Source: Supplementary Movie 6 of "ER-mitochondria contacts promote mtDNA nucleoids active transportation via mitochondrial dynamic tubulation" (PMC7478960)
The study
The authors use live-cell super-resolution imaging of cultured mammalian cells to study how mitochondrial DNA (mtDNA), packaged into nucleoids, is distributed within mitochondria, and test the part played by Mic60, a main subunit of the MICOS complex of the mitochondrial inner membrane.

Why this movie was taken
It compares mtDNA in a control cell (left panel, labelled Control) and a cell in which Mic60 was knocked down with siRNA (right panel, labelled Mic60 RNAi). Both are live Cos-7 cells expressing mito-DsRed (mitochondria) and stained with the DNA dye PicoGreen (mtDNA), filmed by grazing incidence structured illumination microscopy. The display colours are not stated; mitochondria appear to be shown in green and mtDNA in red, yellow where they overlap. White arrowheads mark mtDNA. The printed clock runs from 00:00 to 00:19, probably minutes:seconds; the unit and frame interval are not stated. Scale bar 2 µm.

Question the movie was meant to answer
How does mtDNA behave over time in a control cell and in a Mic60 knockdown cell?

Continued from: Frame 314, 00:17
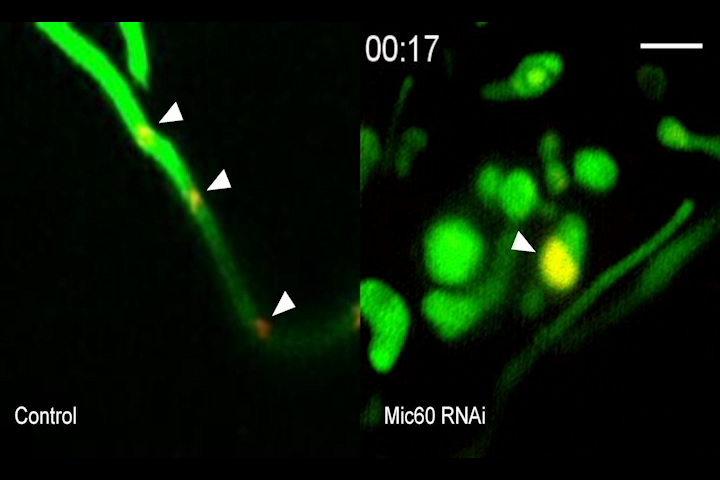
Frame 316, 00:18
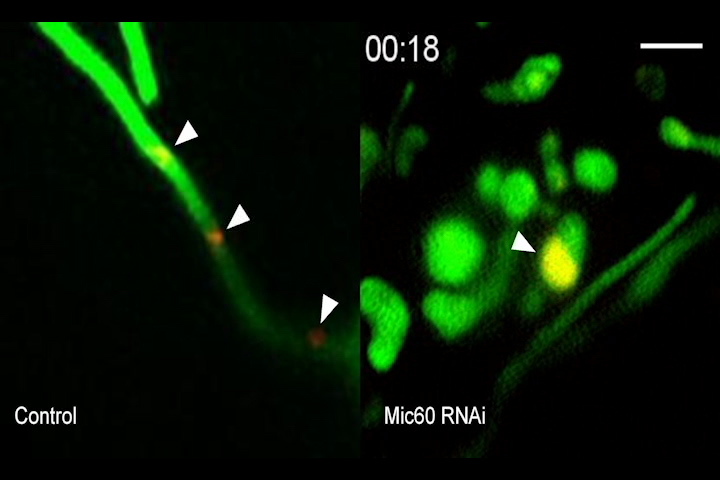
The control mtDNA resumes a fast forward run along the path of its tubule. The first, second and third nucleoids advance about 0.9, 1.5 and 1.85 µm, and the third rounds the lower bend, which stays roughly in place. That fits a tubule drawn lengthwise along a fixed track, probably cytoskeletal, with the larger steps lower down suggesting a pull from that end. Since neither end of the tubule is in view and its outline hardly shifts, nucleoids travelling through the matrix of a stationary tubule would look similar. The upper kink flattens somewhat without moving, and the first gap recovers from about 2.7 to 3.3 µm as the nucleoids advance rather than recoil. The second nucleoid now lies in weaker mito-DsRed signal because it has passed the place where the tubule always dims, probably where it leaves the illuminated layer; the lowest is no longer visible. The neighbouring mitochondrion's tip advances about 0.6 µm, still separated by a dark gap.

In the Mic60-depleted cell, the mtDNA mass stays fixed and unsplit, while the long thin tubule's tip shifts only about 0.2 µm.

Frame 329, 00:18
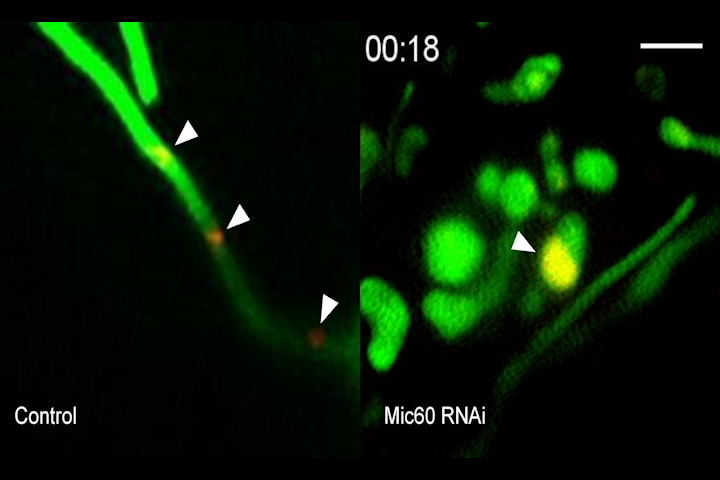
Neither cell visibly changes here: the control mitochondrion keeps its three visible nucleoids where the fast forward run left them, the third just past the lower bend, and the Mic60-depleted cell's mtDNA mass stays whole at one end of its host. The clock still reads 00:18, and even the control tubule and the neighbouring mitochondrion's tip, which had both just been advancing, are unchanged, so this is almost certainly the same time point held on display. It therefore cannot show whether the run continues, stalls or recoils as earlier advances did, or whether the lowest nucleoid, no longer visible, will return. Nor does it add evidence for fusion with the neighbouring tip or for immobility of the clustered mtDNA.

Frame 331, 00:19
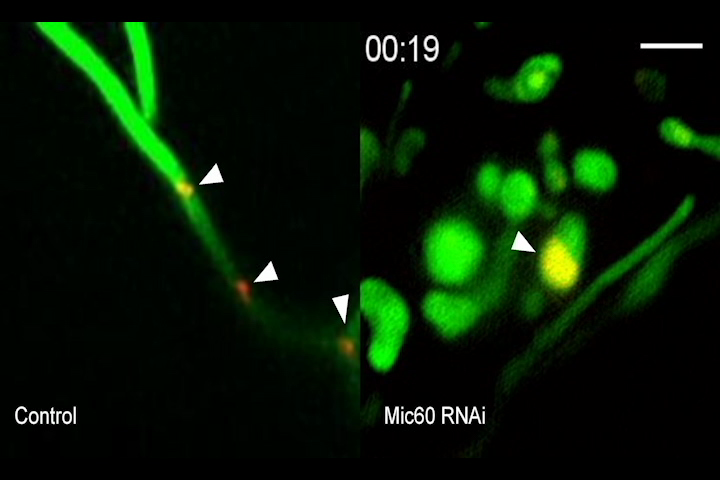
The control mtDNA continues its fast forward run: the first, second and third nucleoids advance about 1.3, 1.9 and 1.0 µm farther along almost the same path. The third now moves least, which weakens the earlier idea of a simple pull from the lower end. The upper bend stays where it was, though the first nucleoid has now passed about 1 µm beyond it, so the nucleoids are moving through a fixed course, either with a tubule threaded along it or inside a tubule that holds still. The first gap widens from about 3.3 to 3.8 µm, the largest yet, while the stretch between them becomes straight, narrower and dimmer, probably through stretching, tilt or both. The second closes on the third by about 0.75 µm even though the bend between them does not sharpen, so compression, tilt or sliding in the matrix must contribute. The neighbouring mitochondrion's tip advances about 0.5 µm and meets the tubule's side; the dark gap is no longer clear, but contact or overlap does not establish fusion.

In the Mic60-depleted cell, the mtDNA mass ends as it began, unsplit and fixed to within about 0.1 µm in a nearly static host, while the tapered neighbour rounds slightly. The second rounded body beside the swollen sphere is now almost as bright as that sphere. Clustering and immobility thus occur together here, but their causal order remains unresolved.

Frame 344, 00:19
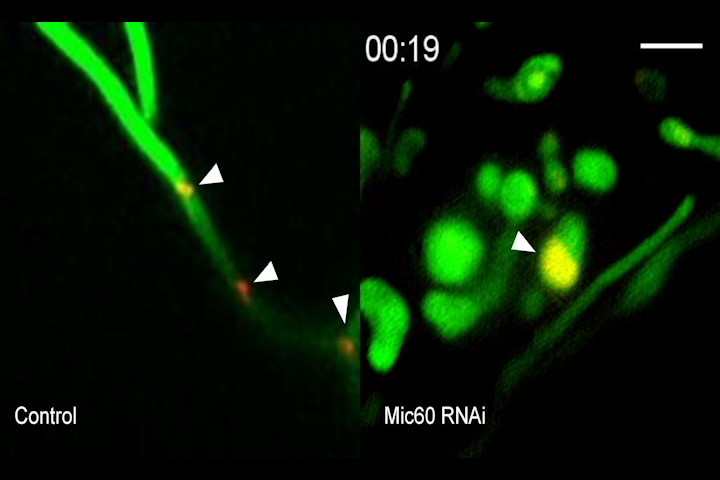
Neither cell visibly changes here: the control mitochondrion keeps its three visible nucleoids spaced along the drawn-out tubule, and the Mic60-depleted cell's mtDNA mass stays whole at one end of its host. The clock still reads 00:19, and even the control nucleoids and the neighbouring mitochondrion's tip, both advancing just before, are unchanged, so this is almost certainly the same time point held on display. It therefore cannot show whether the control run continues or recoils, or whether the tip now touching or overlapping the tubule goes on to fuse and share its matrix. Nor does it add evidence that the clustered mtDNA is immobile. That case rests on the distinct time points, in which the mass stayed put while control nucleoids travelled micrometres, by transport of the tubule, by movement within it, or by both. With one cell per condition, the movie cannot separate an effect of clustering from an effect of a swollen, poorly motile host.

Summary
MtDNA nucleoids sit in the mitochondrial matrix, so they travel when their mitochondrion moves and may also shift within it. The control nucleoids stay separate while they shuttle: small reversals at 00:02–00:03, a fast advance at 00:04, uneven steps around an S-shaped bend through 00:07, a net retreat at 00:10, another advance at 00:12–00:13, and back-and-forth movement at 00:14–00:17. A final run at 00:18–00:19 leaves the first three about 5.5, 6.9 and 4.6 µm from where they began. Their spacing changes too: the first gap grows from about 2.4 to 3.8 µm while the second shrinks from about 6.1 to 4.0 µm. Cytoskeletal forces probably drive these movements, but neither cytoskeleton nor motors are labelled. Another mitochondrion's tip enters at 00:15 and meets or overlaps the tubule by 00:19, without established fusion.

The Mic60-depleted cell contains many swollen mitochondria, one holding a large mtDNA mass. That mass stays unsplit and fixed to within about 0.1 µm from 00:00 to 00:19, while nearby mitochondria reshape and slightly shift. A second rounded body becomes distinct beside a swollen sphere at 00:10 and brightens to the end.

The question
The movie answers this partly. Control mtDNA remains as small, separate nucleoids and moves by micrometres, most clearly at 00:00, 00:04, 00:18 and 00:19. In the Mic60-depleted cell, marked mtDNA forms a mass over 1.5 µm long at the start that stays in place, as 00:00, 00:06, 00:13 and 00:19 show. The contrast is clear in these two cells, but the mass is already present at the start, so its formation is unseen. Clustering may not be what stops it: its swollen host is also nearly static, and in A549 cells bloated mitochondria with clustered nucleoids also hold their position for hours without Mic60 knockdown (PMC7993880). One cell per condition, without a rescue, cannot establish Mic60's role.

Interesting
From 00:05 to 00:19 the control's S-shaped bend stays in nearly the same place while the second nucleoid, and later the first, pass through it; the point where mito-DsRed dims also stays put. The first gap shrinks and recovers as the first nucleoid enters and leaves the bend (about 2.8 µm at 00:15, 3.4 at 00:16, 2.7 at 00:17). The tubule could be threaded along a fixed track and compressed, or nucleoids could move inside a tubule that holds still. The sideways shift at 00:14 shows some carrying by the tubule. In another movie of this study, a nucleoid closes on a branch point that stays nearly in place, so both are plausible. I am confident of the movement, unsure of the cause. Photoactivated matrix or inner-membrane marks, tracked in 3D, would separate these.

The mtDNA mass stays at one end of its host, whose other end shows little PicoGreen. Internal membranes might confine it, or two mitochondria might overlap. The position is clear, the cause a guess. Correlative electron tomography and matrix photobleaching would test it.

A small mtDNA spot just beside the mass at 00:00 dims and is almost undetectable by 00:13, fading much more than the mass or another nearby nucleoid, while part of the mito-DsRed around it remains. General bleaching is therefore not enough; leaving the illuminated layer, dye loss or mtDNA loss could explain it. The fading is clear, the cause is not. Volumetric imaging with a second nucleoid marker, such as TFAM, would help.

